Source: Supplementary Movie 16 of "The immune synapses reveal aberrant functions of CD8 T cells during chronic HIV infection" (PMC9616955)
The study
The authors place human blood CD8 T cells, from people with and without HIV, on glass-supported flat lipid bilayers carrying anti-CD3 antibody and the adhesion ligand ICAM-1, which stand in for a target cell. They film the contact area and sort cells into four contact classes.

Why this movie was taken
It shows granule release by one cell representing one class; the donor is not stated in the text available. It appears to be the two-colour version of Movie 15, with the anti-CD3 channel left out. Blue is Cy5-labelled ICAM-1 in the bilayer (wide-field), brighter where it accumulates under the cell. Red is Alexa Fluor 568 anti-CD107a Fab in the medium (TIRF), marking CD107a exposed at the contact surface when granules fuse with the cell membrane. Single panel, 24 frames, no printed clock or scale bar. The methods give one image per minute for 30 min; the exact start is not stated.

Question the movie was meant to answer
Where and when does CD107a signal appear at the contact, relative to ICAM-1, and how do both change over time?

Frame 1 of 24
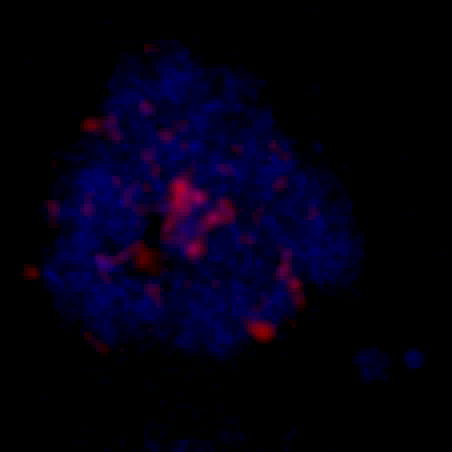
The CD8 T cell is pressed against a bilayer that imitates a target cell, and it has already spread and begun exposing CD107a at the contact. Anti-CD3 in the bilayer triggers the T cell receptor complex, and that signalling shifts the integrin LFA-1 to its high-affinity form, so it captures mobile ICAM-1 under the cell. In well-organised cytolytic synapses known from other work, actin flow gathers LFA-1–ICAM-1 into a peripheral ring around central receptors, while microtubules bring perforin- and granzyme-loaded granules to a secretory site inside that ring. Fusion puts the granule membrane protein CD107a on the surface, where the Fab in the medium can bind it. The movie tests whether this cell confines release that way.

Here ICAM-1 is gathered in a broad, patchy, lobed contact with no clean ring, only a small ICAM-1-poor gap near the middle. The strongest CD107a forms a broken cluster beside that gap, with one patch reaching into it, so some granules have probably fused centrally before this frame. Other CD107a spots are scattered through the adhesive zone and along its edge, suggesting release is not tightly focused, although spots at or beyond the edge could be Fab on membrane fragments or stuck to the bilayer.

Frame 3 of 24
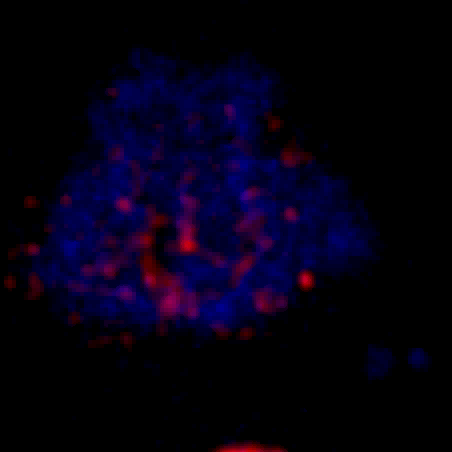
The T cell exposes more CD107a while spreading it out, so new granule fusions are probably adding to the contact rather than old membrane only rearranging. Total CD107a signal at the contact rises by more than a third over the two minutes, yet the share in the interior falls from about 60% to 40%. The compact central cluster first breaks into separate patches. By this frame, CD107a curves along the persistent ICAM-1-poor gap and on into the adhesive zone near one margin, with further patches on the far side of the centre. Membrane flow and internalisation could also move the signal, and images a minute apart cannot separate them site by site.

ICAM-1 stays patchy while the outline shifts: one end splits into two lobes, a side lobe extends, and the opposite margin pulls back slightly. This suggests actin protrusion and retraction are still uneven, so LFA-1 adhesion is not sealing off a stable centre. More CD107a spots now lie just outside the ICAM-1 zone, either under weakly adherent cell edge or on shed membrane. The bright CD107a object entering far from the contact probably belongs to another cell or debris.

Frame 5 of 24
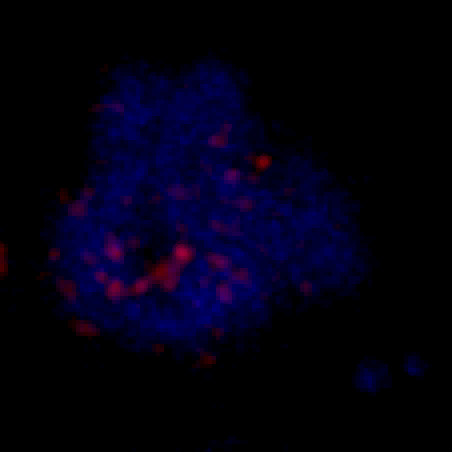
The T cell loses about half of its exposed CD107a signal in two minutes, and what remains gathers around the ICAM-1-poor gap, so removal now outpaces new release while release stays biased toward this region. The steepest drop comes in the first minute, when the curved deposit along the gap largely disappears, leaving a smaller patch inside a gap that has stretched into a slit. By this frame the gap is rounder, and a new chain of CD107a patches borders it on the side nearest the cell margin. Loss this fast fits internalisation, dispersal in the membrane, or lifting of membrane out of the thin TIRF layer; bleaching of bound Fab could add to it. The new chain is probably fresh fusion plus patches swept there by actin flow.

LFA-1 still holds ICAM-1 across all the lobes, with a faint band curving outside the chain, at most a partial ring. The side lobe now carries little CD107a, so adhesion alone does not set where granules fuse. Scattered spots persist elsewhere, including at the margin. The large CD107a object has gone from its earlier place, supporting passing debris or another cell.

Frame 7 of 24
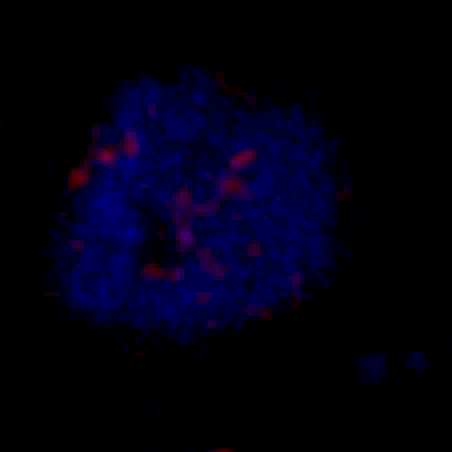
The T cell rounds up and slightly shrinks its contact while exposed CD107a keeps falling, by about a third over the two minutes, and shifts place. A cleft beside the side lobe first fills with ICAM-1; then the lobe's tip and parts of the margin pull back, so rounding combines advance with withdrawal and the contact ends about 6% smaller. The ICAM-1-poor gap stretches, then widens, but stays off-centre, with denser ICAM-1 on its margin-facing flank: still a lopsided enclosure, not an even ring.

CD107a first leaves most of the chain on the gap's margin side and appears as a diffuse patch across the gap, toward the middle of the contact. That patch then thins into a branching trail, while a short deposit persists at one end of the gap. Diffuse, then patchy signal could be granule membrane spreading after fusion and being partly retrieved, or older CD107a swept along. A new row of CD107a spots at the cell edge, well away from the gap, suggests peripheral release, though transport or shed membrane could also put it there. By this frame the gap holds no more CD107a than the rest of the contact, so it is used intermittently and not as a steady secretory pocket.

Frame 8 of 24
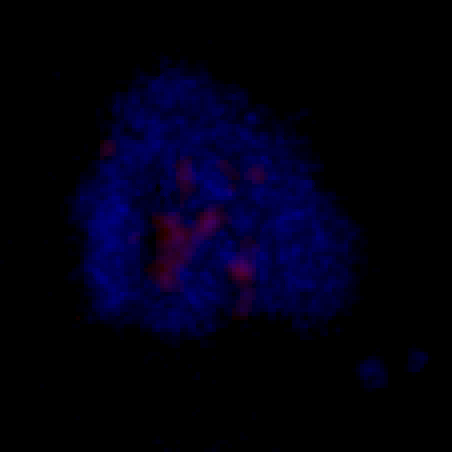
The T cell's remaining CD107a now lies mostly in the interior of the contact, as a broad, branched patch filling much of the ICAM-1-poor gap with an arm toward the contact centre. The gap is about five times richer in CD107a than the contact as a whole. This step probably spans two minutes: the version of this cell with anti-CD3 has one more image here, showing bright new deposits in the gap and nearer the centre. Granules therefore probably fused there, and the present patch is what is left as that membrane spreads or is retrieved. A second focus sits apart, trailing along an ICAM-1-poor channel toward the cell margin, so release is still not confined to one pocket.

The row of edge spots is reduced to one as the nearby margin pulls back, which fits deposits on mobile cell membrane. The CD107a image is also softer here, though, so faint spots may be missed and the patch may look broader than it is. The cell also withdraws along other margins, extends on one side and opens a cleft where the channel meets the edge, so the rounded adhesive sheet was temporary. LFA-1 still holds denser ICAM-1 on the gap's outer flank, but no closed ring forms.

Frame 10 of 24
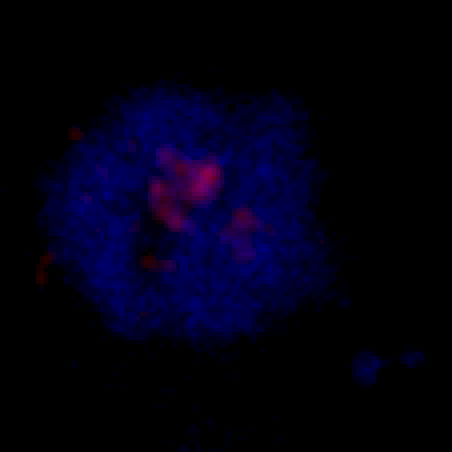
The T cell goes through a burst of dispersed CD107a exposure, then concentrates the signal in the contact interior within about a minute. First, many separate spots appear across the adhesive zone and along the margin on the gap's outer flank, while the branched interior patch breaks up. Total CD107a signal nearly doubles, and with so many spots in new places this suggests a volley of granule fusions at several sites. By this frame a quarter of the signal has gone, and two bright, joined patches sit at one end of the ICAM-1-poor gap, with a dimmer patch apart; almost 90% of CD107a now lies in the interior. The image is softer, so faint outlying spots may be missed, but blurring alone would dim the interior, and it stays as bright. Inward actin flow probably gathers some exposed CD107a, while retrieval of outlying membrane and fresh central fusion could also contribute.

The cell advances its margin on the gap's outer flank, withdraws parts of the opposite side and closes the cleft. LFA-1 now holds ICAM-1 all around the interior, yet ICAM-1 also overlaps the CD107a patches, so clustering does not require a cleared secretory pocket. A few CD107a spots remain at or just beyond the advancing edge, possibly shed membrane.

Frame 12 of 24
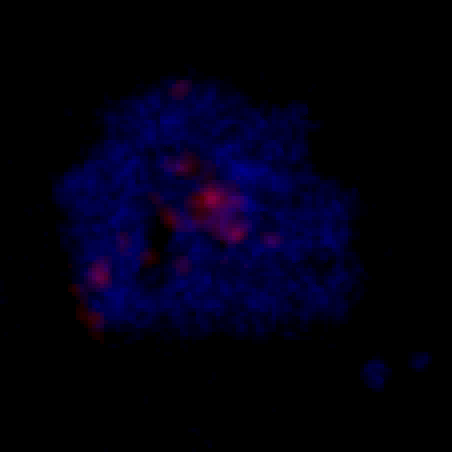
The T cell shifts its weight across the bilayer, and its main CD107a cluster moves deeper into the contact. The margin on the gap's outer flank pulls back slightly while the opposite side advances over both minutes, probably through uneven actin protrusion. The joined patches first become a dimmer, broken arch, then condense into a two-focus cluster nearer the contact centre, leaving smaller fragments behind. This fits exposed granule membrane spreading and being swept inward, although new fusions probably add to it. The separate dim patch largely disappears, consistent with dispersal or retrieval.

Release still looks dispersed: a bright CD107a patch appears within the adhesive zone beyond the gap's outer flank, and another at a distant margin. The edge deposits seem to shift along the retracting margin, so they more likely sit on mobile cell membrane than on fragments fixed to the bilayer. LFA-1 keeps ICAM-1 dense beside the interior cluster, but the ICAM-1-poor slit stays off-centre and most CD107a lies outside it.

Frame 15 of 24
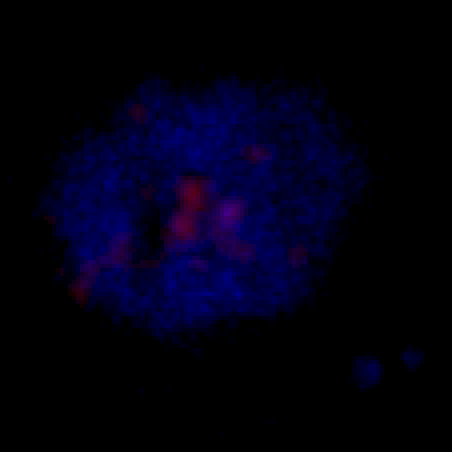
The T cell spreads exposed CD107a through a branching interior network, then shows it as a few patches, with no net rise in total signal. The two-focus cluster first sends out arms as a separate deposit fills part of the ICAM-1-poor gap. A minute later CD107a is brightest in the gap, which holds about a tenth of the total, and loops around small ICAM-1-poor pockets nearby. Signal appearing inside the gap suggests fresh granule fusion, although older CD107a could have flowed there. By this frame the gap is again an almost CD107a-free slit, with two joined patches beside it and another within ICAM-1 nearer the centre. The CD107a image is softer here, so fine branches may have merged or dropped out, but the emptying of the gap is clear. The inward shift I described earlier was therefore not a lasting move to one central site.

LFA-1 adhesion stays broad as the cell extends a pointed lobe, withdraws it and fills the neighbouring notch, rounding the contact without forming an even ring. A CD107a spot beyond the opposite edge disappears within a minute, so it was probably loosely attached or on a transient protrusion. A new trail then links the gap's outer flank to that margin, keeping peripheral exposure or transport in play.

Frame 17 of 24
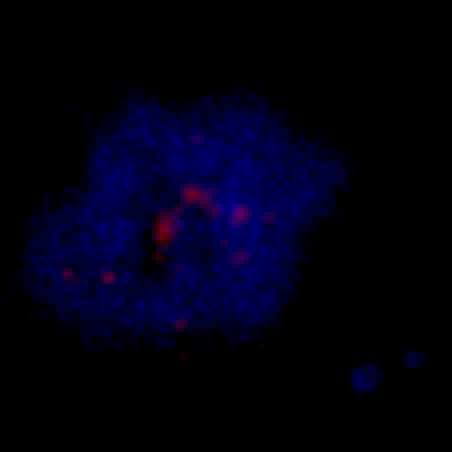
The T cell breaks up its interior CD107a and then gathers the signal beside and inside the ICAM-1-poor gap, while total exposure keeps falling. First the interior patches split into a chain along the gap's inward side, many small spots are seen across the adhesive zone, and a paired deposit appears near a distant margin. Total signal drops by almost a third in that minute, so this is not a clear volley of release: the paired deposit probably marks fusion or transport there, but the image has also sharpened and some small spots may only have become visible. By this frame the paired deposit and most small spots are gone, too quickly for CD107a simply to accumulate on the surface. In two equally sharp images the interior share rises from about 57% to 83%. An elongated deposit now reaches into the gap, which was nearly empty a minute before, and joins an arch over its inner end, so central flow, new fusion there, or both could be at work.

The trail to the outer margin collapses to small spots rather than feeding a lasting edge deposit. The cell pushes a lobe outward on that side, opens a notch beside it and withdraws opposite, probably through uneven actin protrusion and retraction. LFA-1 adhesion shifts with it, still without a closed ring.

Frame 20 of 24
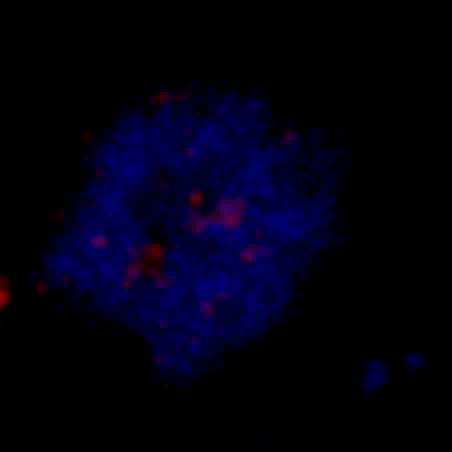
The T cell again scatters CD107a exposure and then regroups it, this time at two separate interior sites. The arch breaks up within a minute, leaving a diffuse patch at its inner end, while the patch within ICAM-1 brightens and other deposits appear toward both flanks. A minute later CD107a is spread over more patches and a branching trail toward the margin, again suggesting several granule fusions. By this frame most of the trail has gone. One branched cluster sits near the contact centre, and a diffuse deposit occupies an end of the gap that was nearly CD107a-poor, probably fresh fusion, although inflow is possible.

The cell withdraws on the gap's outer flank and pushes a lobe out on an adjacent side. An edge spot shifts along the withdrawing margin and fades, and new spots appear just outside ICAM-1, some where a lobe has just pulled back, fitting thinly attached or shed membrane. LFA-1 briefly surrounds a broader ICAM-1-poor interior, but ICAM-1 remains patchy and does not confine CD107a.

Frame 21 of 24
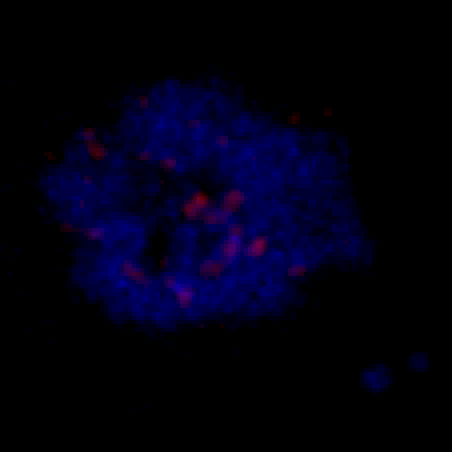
The T cell redistributes exposed CD107a from two interior sites into a broken arc around the contact's interior, with almost no change in the total. The diffuse deposit in the ICAM-1-poor gap is gone within a minute, leaving a dark slit with one faint spot at its rim and short deposits in the ICAM-1 beside its end. Some of that membrane may have spread outward while the rest was retrieved or lifted from the bilayer. The branched central cluster becomes several patches, and others continue the arc through ICAM-1. A steady total fits rearrangement of older CD107a, or new granule fusions balanced by retrieval. Exposure therefore follows the border of the interior more than its cleared middle, though separate deposits near the margins keep it dispersed.

The cell makes its largest one-minute change of outline: it fully withdraws its recently extended lobe and pushes out a pointed corner and a lobe on other sides, so protrusion keeps switching direction. LFA-1 adhesion encloses a wider, patchy ICAM-1-poor interior, but as a broad, uneven sheet. Several small CD107a spots lie just outside ICAM-1 on different sides, consistent with thin or shed membrane.

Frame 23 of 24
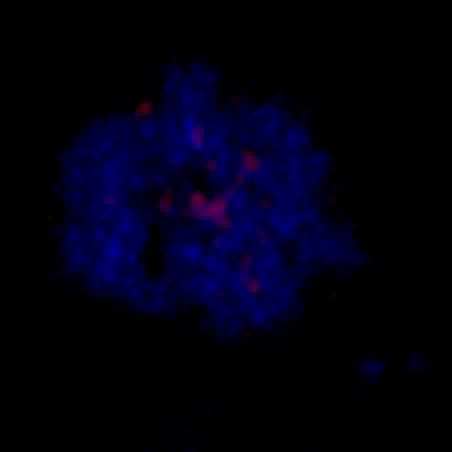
The T cell keeps one CD107a cluster beside a small ICAM-1-poor pocket near the contact centre while most of its other deposits turn over. Within a minute, much of the arc on the slit side fades and a bright pair appears in the ICAM-1 across the pocket, probably from new fusions there. By this frame the pair has shrunk to one dim patch, and total exposed CD107a has dropped by about a third in the last minute, so removal outpaces release. The central patches have joined, and a thin arm links them to a deposit farther out. The arm could be granule membrane drawn inward by actin flow or spreading outward. Persistence at the centre suggests repeated release or trapping of older CD107a, but the nearby slit stays almost CD107a-free, so clearing ICAM-1 does not by itself create a release site.

The cell fills a notch on the slit-facing flank, withdraws a lobe opposite and extends a narrow lobe elsewhere, so LFA-1 adhesion remains an unstable sheet. Some CD107a spots remain just outside ICAM-1, fitting thin or shed membrane.

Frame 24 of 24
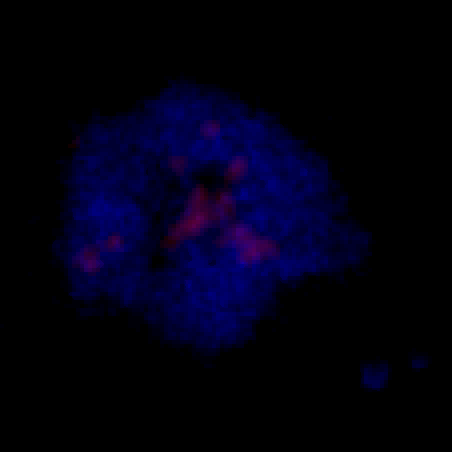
The T cell ends the movie still exposing CD107a at several sites, with the strongest signal in the contact interior and total signal up by about 70% in the last minute. That rise makes some new granule fusion likely, so release has probably not stopped. The central cluster stretches into an elongated deposit running from the ICAM-1-poor pocket toward the shrinking slit, while the arm to the outlying patch breaks. A broad deposit appears in nearby ICAM-1 as a smaller one closer to the margin disappears, so inward transport, fresh fusion or both could explain it. The new pair on the slit's outer flank, where only a faint spot lay farther in, more strongly suggests new release.

The cell withdraws its narrow lobe and fills notches, rounding the contact. LFA-1 adhesion encloses the interior as a broad sheet. Most spots outside ICAM-1 are no longer seen; the CD107a image is softer here, so they may have detached, been withdrawn or simply blurred out. Total exposure is still only about a quarter of its early peak. Across the movie, CD107a repeatedly favours the interior but never settles into one ringed secretory site.

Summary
The T cell reads anti-CD3 as target contact, grips ICAM-1 through LFA-1, and exposes CD107a where granules fuse. In well-organised synapses an adhesion ring surrounds a central secretory site, as in this study's ring-forming cell, where CD107a builds up inside the ring. This cell never holds that arrangement. Release is under way at frame 1, probably about 2 min after settling, as companion captions state. CD107a first lies beside an off-centre ICAM-1-poor gap and in scattered spots. Its total peaks at frame 3, halves by frame 5 and is about a quarter of the peak by frame 8. A dispersed burst nearly doubles it at frame 9, but from frame 16 to the end it averages about a quarter of the early level, with a small rise at frame 19 and a larger one at frame 24. Removal, probably by retrieval or dispersal, thus outpaces release after the first minutes; bleached Fab may contribute. Meanwhile the cell extends and withdraws lobes, and ICAM-1 remains a broad, patchy sheet that shrinks by about 15% with little net displacement. Frames are nominally a minute apart, but one image is probably missing between frames 7 and 8, so later times run a minute longer.

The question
The movie answers this partly. CD107a is present from frame 1 to frame 24. Its interior share is 40–60% in frames 1–7 and mostly 60–90% from frame 8 to frame 18, in about a quarter of the contact area, then 50–75%; it also appears throughout the ICAM-1 zone and at its edge. It overlaps ICAM-1 (frames 10, 12 and 24). The gap is enriched in CD107a at least twofold in about half the frames (1–6, 8, 9, 13, 14, 17 and 20) but holds at most about an eighth of the signal. In the version with anti-CD3, roughly half to three quarters of CD107a in frames 8–18 lies over the anti-CD3-rich interior. ICAM-1 amount stays steady while its outline changes, and it at most partly encloses the interior (frames 19 and 21). Release therefore looks early-weighted and interior-biased but dispersed. First release was missed, and one-minute sampling cannot separate fusion from transport. One cell cannot establish a class or an effect of HIV.

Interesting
First, CD107a does not accumulate: it falls several-fold, with brief rebounds, and scatters then regroups (frames 9–10, 16–17 and 18–20). Bright new spots still appear late, so dimming alone does not explain the fall. It could reflect volleys of fusion followed by endocytosis; granule membrane retrieval at the synapse is known, and in other lytic synapses LAMP-1 (CD107a) is exposed and internalised in one stable central cluster (PMC5241346), unlike here. The fall is fairly certain. The regrouping is moderately certain, because the CD107a image is softer in frames 8, 10–15 and 24; the mechanism is not. Second-scale TIRF with a pH-sensitive granule reporter, with and without acute dynamin inhibition, could separate these.

Second, the ICAM-1-poor gap is one persistent structure, present in every frame and moving only a few per cent of the contact width while the margins swing around it, yet it is filled with CD107a at some times and nearly empty at others (frames 20 and 21). It could be an actin-cleared or intermittently lifted membrane domain visited by granules, or a bilayer defect the cell spreads over. Elsewhere ligand-bound LFA-1 guides granule secretion (PMC9184626), which fits most CD107a lying within ICAM-1 instead. Interference reflection with actin and centrosome markers would test this.

Third, CD107a spots outside ICAM-1 sometimes follow withdrawing margins and later disappear (frames 12 and 20). They could be thin protrusions or loosely held vesicles that carry lytic cargo away from the contact. Confidence is low; a membrane dye and perforin labelling could distinguish them.

